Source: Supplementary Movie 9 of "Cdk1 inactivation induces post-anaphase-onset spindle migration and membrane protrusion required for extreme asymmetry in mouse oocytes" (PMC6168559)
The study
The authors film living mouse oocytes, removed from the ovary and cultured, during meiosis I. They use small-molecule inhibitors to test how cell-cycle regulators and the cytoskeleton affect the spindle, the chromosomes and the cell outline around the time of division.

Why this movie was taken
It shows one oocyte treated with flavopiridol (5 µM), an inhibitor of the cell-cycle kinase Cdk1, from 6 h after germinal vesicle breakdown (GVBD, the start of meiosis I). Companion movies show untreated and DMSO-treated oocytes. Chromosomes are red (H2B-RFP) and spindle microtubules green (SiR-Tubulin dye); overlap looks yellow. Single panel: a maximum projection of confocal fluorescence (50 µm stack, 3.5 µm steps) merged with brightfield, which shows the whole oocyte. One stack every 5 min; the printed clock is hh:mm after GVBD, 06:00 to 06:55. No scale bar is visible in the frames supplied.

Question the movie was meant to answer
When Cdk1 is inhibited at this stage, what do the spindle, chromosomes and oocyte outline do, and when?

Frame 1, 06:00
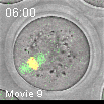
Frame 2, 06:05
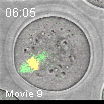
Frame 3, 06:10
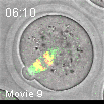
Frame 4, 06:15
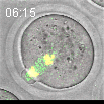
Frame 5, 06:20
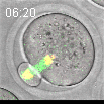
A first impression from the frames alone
The oocyte makes a nearly spindle-free bulge before the outer pole fills it. Seen: at 06:10 a rounded protrusion has formed with no chromosomes and almost no SiR-Tubulin beyond its neck. The outer pole sits at the neck and enters a bulge that already exists at 06:15. At 06:00-06:05 the same cortex was only slightly flattened. Established: local myosin-driven cortical contraction can make protrusions in eggs, and a migrating spindle has also been proposed to push the membrane out. Inference: once Cdk1 activity falls, the cortex may soften or be pressurised locally, so the bulge opens first and the spindle then moves in. A brief push between frames remains possible.

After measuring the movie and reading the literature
The bulge briefly outran the spindle that fills it
In one mouse egg treated with a Cdk1 inhibitor, the future polar-body bulge appeared almost empty while the chromosomes and spindle sat further from the cell edge than five minutes before, and the spindle moved in by the next frame; a second egg with the same drug did not do this.

Two limits come first. The pattern was not repeated: 0 of 3 other protruding movies show it. And the test that would settle the order of events, imaging pole and membrane every 15-30 s, cannot be done on 5-min frames.

A polar body starts as a bulge of the egg surface over the outer end of the spindle. The source paper argues that once Cdk1 falls, new actin propels the spindle, which pushes the bulge out. The first reader noticed that in Movie 9 the bulge at 06:10 looks empty.

That observation holds, in one oocyte and one frame. The bulge is about 8 px high and 16 px wide; 4% of it carries tubulin (22% at a loose threshold) and none carries chromosomes. At 06:15, 39% does. The same measurement returns 92% in Movie 15, so it can detect a filled bulge.

Tracking adds one point. Between 06:05 and 06:10 the chromosome midpoint moved 6.4 px away from the bulge and the outer pole 4-5 px, although the spindle was lengthening; both then moved outward. This survives a mask-free repeat at three thresholds and a circle fit. The outer chromosomes themselves hardly moved.

Other oocytes disagree. In Movie 15, same drug and stage, the pole sits at the tip of a tent and moves outward. In Movie 10 the pole reaches the cortex first. The DMSO oocyte dips by 2 px at its midpoint but its pole advances.

The reader's interpretation is partly supported: 'bulge first, spindle second' fits this oocyte, but softening or pressure was not measured. A bulge that needs no spindle is contradicted by the paper: none in 21 of 21 nocodazole plus flavopiridol oocytes, where chromosomes in Movie 16 lay no deeper than in Movie 9. Three of 16 nocodazole oocytes did make small transient protrusions. ROCK inhibition did not stop protrusion, and none preceded spindle arrival.

A push and recoil inside the gap remains nearly as likely as a true lead. Focal plane is a further worry: Supplementary Fig 4a shows brightfield and F-actin planes disagreeing at onset.

The paper prints this frame (Fig 2c) without comment and says the spindle does not enter a pre-formed protrusion. Empty protrusions are known in meiosis II. What is left as new is a single meiosis-I exception, worth faster imaging but not a revision of the model.

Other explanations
(1) Push between frames followed by recoil, about 35%. For: pole near the cortex at 06:05 (-0.4 px); pole-led Movies 15 and 10; authors' spindle-removal and cytochalasin data. Against: needs a push and recoil within 5 min; neither recoil nor re-entry is sampled. (2) Tilt, projection, dim tubulin or focal-plane mismatch, about 15%. For: brightfield is one plane and fluorescence a projection; in Supplementary Fig 4a at 00:00 the brightfield shows a bulge while the single F-actin plane shows only a thickened cortex, so plane choice changes what leads; metaphase spindle tilt is unknown. Against: a maximum projection should overstate spindle in the bulge; stack under 10 s; tubulin is seen in the same bulge at 06:15. (3) Cortex softens or is pressurised without a spindle, about 5%. Against: nocodazole plus flavopiridol, no protrusion in 21 of 21; in Movie 16 chromosomes were 0.31-0.38 R deep in the first 35 min against 0.43 R in Movie 9, so depth does not explain the failure; spindle collapse before the cortex, no sustained protrusion in 29 of 29. Myosin form: 38 of 43 Y-27632 spindles that migrated all the way induced protrusion, never before spindle arrival. For, weakly: small transient protrusions in 3 of 16 nocodazole oocytes.

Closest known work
Nearest: PMC6168559 (source, opened). Same oocyte; it claims pole-led protrusion in MI and cites empty protrusions in MII that one pole later occupies. New here: only the measurement that, in this one MI oocyte, the pole and midpoint were further inside at bulge onset. PMC3179692 (opened, excerpts): in MII the cortical cap protrudes and helps rotate a parallel spindle; same idea, different division. PMC8448345 (opened, excerpts): MII protrusions over each DNA cluster at anaphase, then rotation. PMC3690527 (opened, excerpts): Cdc42-GTP cap over segregating homologs, yet PB1 forms without it; no pole-to-bulge timing in the parts read. PMC7341875 (opened, excerpts): same laboratory, MI protrusion 'moulded around the spindle', the opposite view.

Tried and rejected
Background drift from a neighbouring-cell corner: inconsistent, dropped. Movie 16 outline roundness: noisy (98% range about -7 to +8 px), so no bulge there rests on sampled frames and the authors' count. A check pole values for Movie 9 frames 3 and 6 came from split masks and are replaced by a check. A check inner-pole values (45.0, 42.4, 32.6, 37.7) depend on few tail pixels and are not relied on. A check Movie 10 chromosome midpoints invalid (axis unstable). Movie 15 inner pole contaminated by background green. My earlier claim that DMSO repeats the pattern is narrowed: only the midpoint dips, the pole does not.

